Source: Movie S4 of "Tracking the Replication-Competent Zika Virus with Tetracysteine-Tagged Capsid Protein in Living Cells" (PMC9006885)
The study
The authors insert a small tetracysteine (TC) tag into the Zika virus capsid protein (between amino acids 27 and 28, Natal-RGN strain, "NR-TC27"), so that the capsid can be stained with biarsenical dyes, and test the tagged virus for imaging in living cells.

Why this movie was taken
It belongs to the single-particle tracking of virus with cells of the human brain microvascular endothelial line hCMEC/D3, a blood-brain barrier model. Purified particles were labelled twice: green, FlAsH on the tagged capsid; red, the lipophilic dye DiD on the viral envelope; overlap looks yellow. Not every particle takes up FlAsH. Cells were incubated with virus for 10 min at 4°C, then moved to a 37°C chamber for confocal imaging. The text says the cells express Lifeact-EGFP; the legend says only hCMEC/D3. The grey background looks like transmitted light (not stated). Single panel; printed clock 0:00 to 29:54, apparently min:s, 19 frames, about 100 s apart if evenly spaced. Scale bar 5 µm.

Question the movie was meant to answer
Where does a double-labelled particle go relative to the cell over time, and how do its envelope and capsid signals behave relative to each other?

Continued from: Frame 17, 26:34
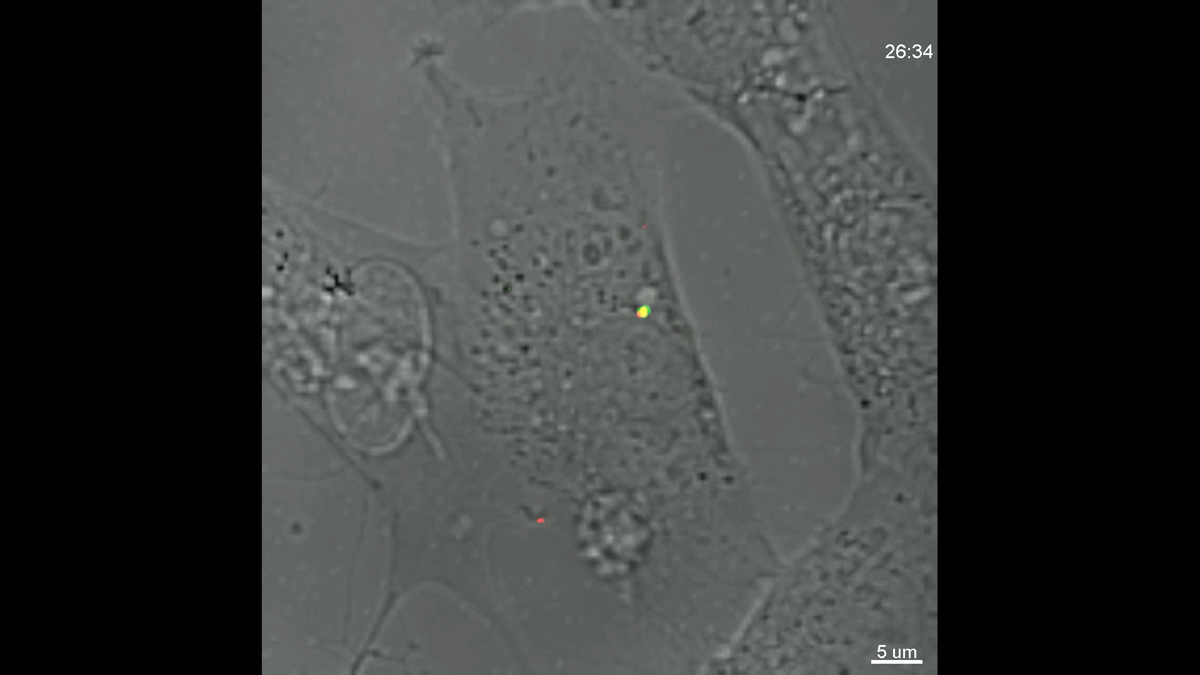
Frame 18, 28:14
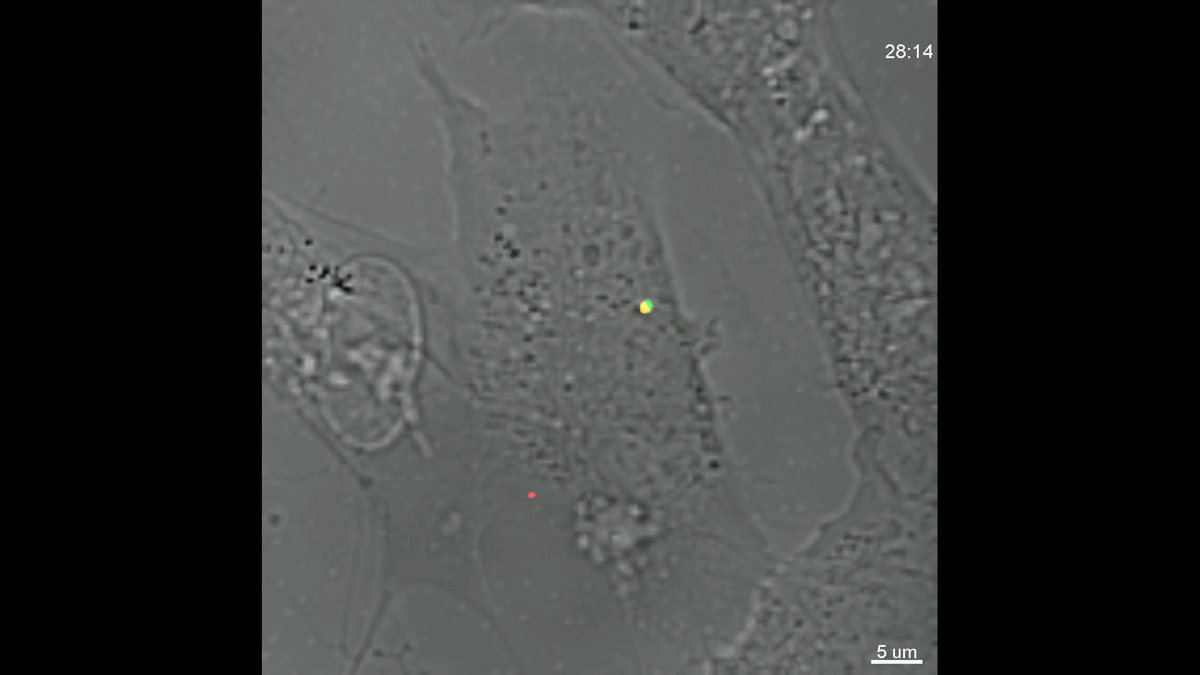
The double-labelled virus has almost stopped beside the central cell's nucleus, moving only about 0.6 µm after its inward run. A pause there would suit an endosome held in the perinuclear region, perhaps between motor runs, but confinement on the cell surface is not excluded. The large vesicle can no longer be made out beside it. Since another pale vesicle in the same cell has also faded, a focus change is likelier than fusion between compartments, and continued contact cannot be judged.

Capsid and envelope stay together, FlAsH again projecting toward the margin. This same-sided offset during a near-stop argues further against motion between exposures, and shows no capsid release.

The DiD-only particle moved about 2.7 µm while the nearby vesicle cluster stayed roughly in place, so any attachment must be mobile. The central cell has pushed out short spikes from the margin nearest the virus, while its upper-corner spikes have largely retracted, suggesting local actin remodelling.

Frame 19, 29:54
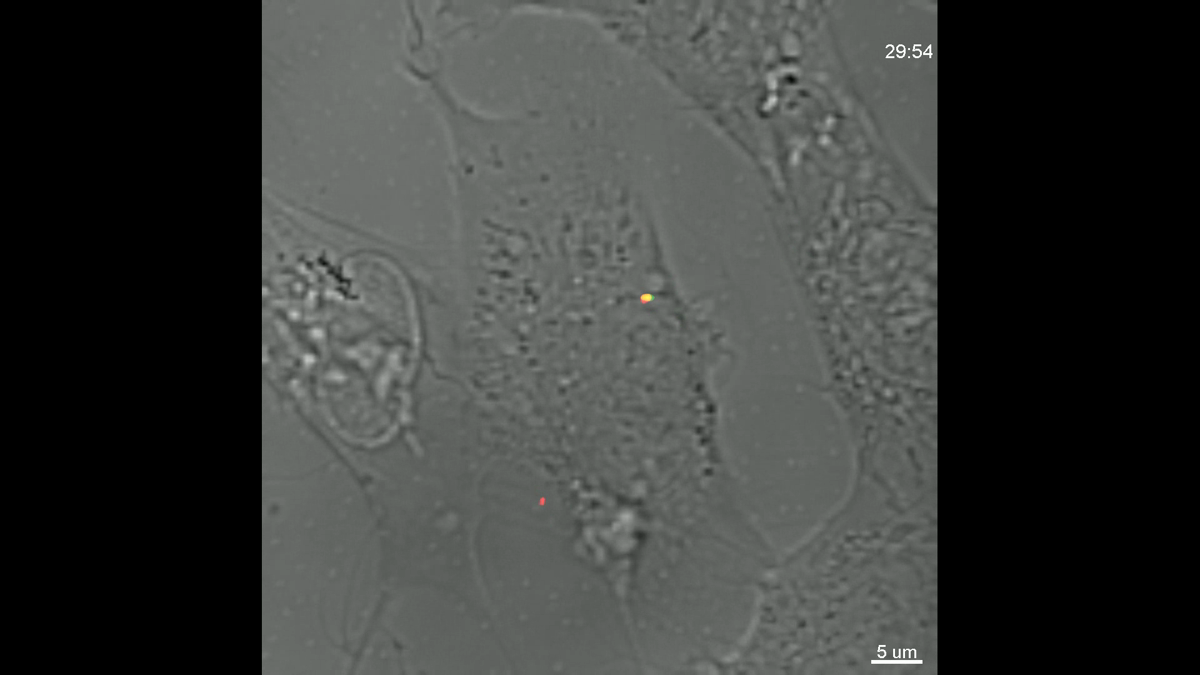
The double-labelled virus is still held beside the central cell's nucleus, having moved only about 0.8 µm, so its pause now spans at least two intervals. What has changed is the capsid label: FlAsH signal fell by about half in this last step while DiD hardly altered. Capsid beginning to leave or disperse could do this, but so could bleaching or the blurred focus seen since 28:14, although DiD did not dim with it. A pale vesicle is again visible on the virus's margin-facing side, probably the same large vesicle. This supports a focus change, rather than compartment fusion, as the reason it disappeared. Their centres are nearly 2 µm apart, close but not demonstrably docked.

Envelope and capsid end the movie still overlapping, with FlAsH toward the margin and DiD exposed opposite. Over 30 min the pair made long runs, reversals and pauses without separating, which fits virus carried in an endosome, although uptake was never shown directly. In other work, single dengue virions fused on average 12.5 min after infection [PMC2592694]; here fusion either did not occur or left the capsid too close to resolve.

The DiD-only particle shifted about 1.2 µm toward the vesicle cluster. The central cell's spikes nearest the virus have faded, while its upper corner has extended a new thin process.

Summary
Zika virus carries its genome and capsid inside a lipid envelope. In other work it enters by clathrin-mediated endocytosis and fuses from acidified late endosomes [PMC6500006]. DiD follows envelope lipid and FlAsH follows capsid, so lasting separation of the two would suggest uncoating. One double-labelled particle, possibly a small cluster, began at the central endothelial cell's thin margin (0:00). It ran about 6 µm toward the nucleus by 3:18, advanced slowly and paused, then reversed and ran about 7 µm back by 11:35, ending less than 3 µm from its start. It hovered there, then ran about 6 µm toward the nucleus again (14:55 to 16:36). It stayed close to a large vesicle from 16:36 to 21:36, moving away from the nucleus with it by 19:56. It ran back beside the nucleus by 23:16, turned inward by 24:55, and then stayed at the nucleus, near that vesicle. FlAsH fell by about half at 29:54 while DiD held. Runs, reversals and pauses fit endosome transport by opposing motors, probably dynein and kinesin, though a surface receptor could also carry it. DiD-only particles came and went, except one that persisted near the lower vesicle cluster. The cell edges remodelled throughout.

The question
The movie answers this partly. The double-labelled particle goes from the cell's thin margin to the edge of its nucleus by a back-and-forth route (0:00, 9:56, 11:35, 16:36, 24:55, 29:54), and ends only about 4 µm from its start. Envelope and capsid signals overlap in every frame, with centres offset by up to about 0.4 µm, so no capsid release was seen. The companion Movie S5 appears to crop the same particle and adds two later, untimed frames in which DiD and the nearest FlAsH spot are about 1 and 2 µm apart. That would fit separation of capsid from envelope after this movie ends, but several FlAsH spots lie nearby, so which one came from this particle is uncertain. Three things remain open. One transmitted-light plane cannot show whether the particle is inside the cell, 100 s sampling hides true speeds, and capsid freed close to the envelope dye would not be resolved. This is also a single particle.

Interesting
1. The virus repeatedly came within about 2 µm of one large pale vesicle (16:36 to 21:36, 24:55, 26:34, 29:54), and once the two moved together by several micrometres (19:56). This could mean transient docking with a late endosome or lysosome, or mere overlap in depth. My confidence is low. Fast z-stacks with Rab5, Rab7 or LAMP1 markers would test it, and nocodazole would test microtubule dependence.

2. FlAsH projected to the same side of DiD in every frame whatever the travel direction (0:00, 11:35, 16:36, 29:54), although the angle varied (13:15). Channel misregistration is the simplest cause; a cluster with unevenly labelled virions could add to it. I am confident of the offset and moderately so of its cause. Multicolour beads and super-resolution imaging would separate these.

3. FlAsH rose several fold between 0:00 and 6:36 with little change in DiD, then halved at 29:54 with DiD unchanged. Focus, dye chemistry or bleaching could explain both, and the final drop could also be the start of capsid loss. I am confident of the displayed change, not its cause. Unprocessed z-stacks taken more often around 30 min, with fusion blocked by bafilomycin as a control, would test it.

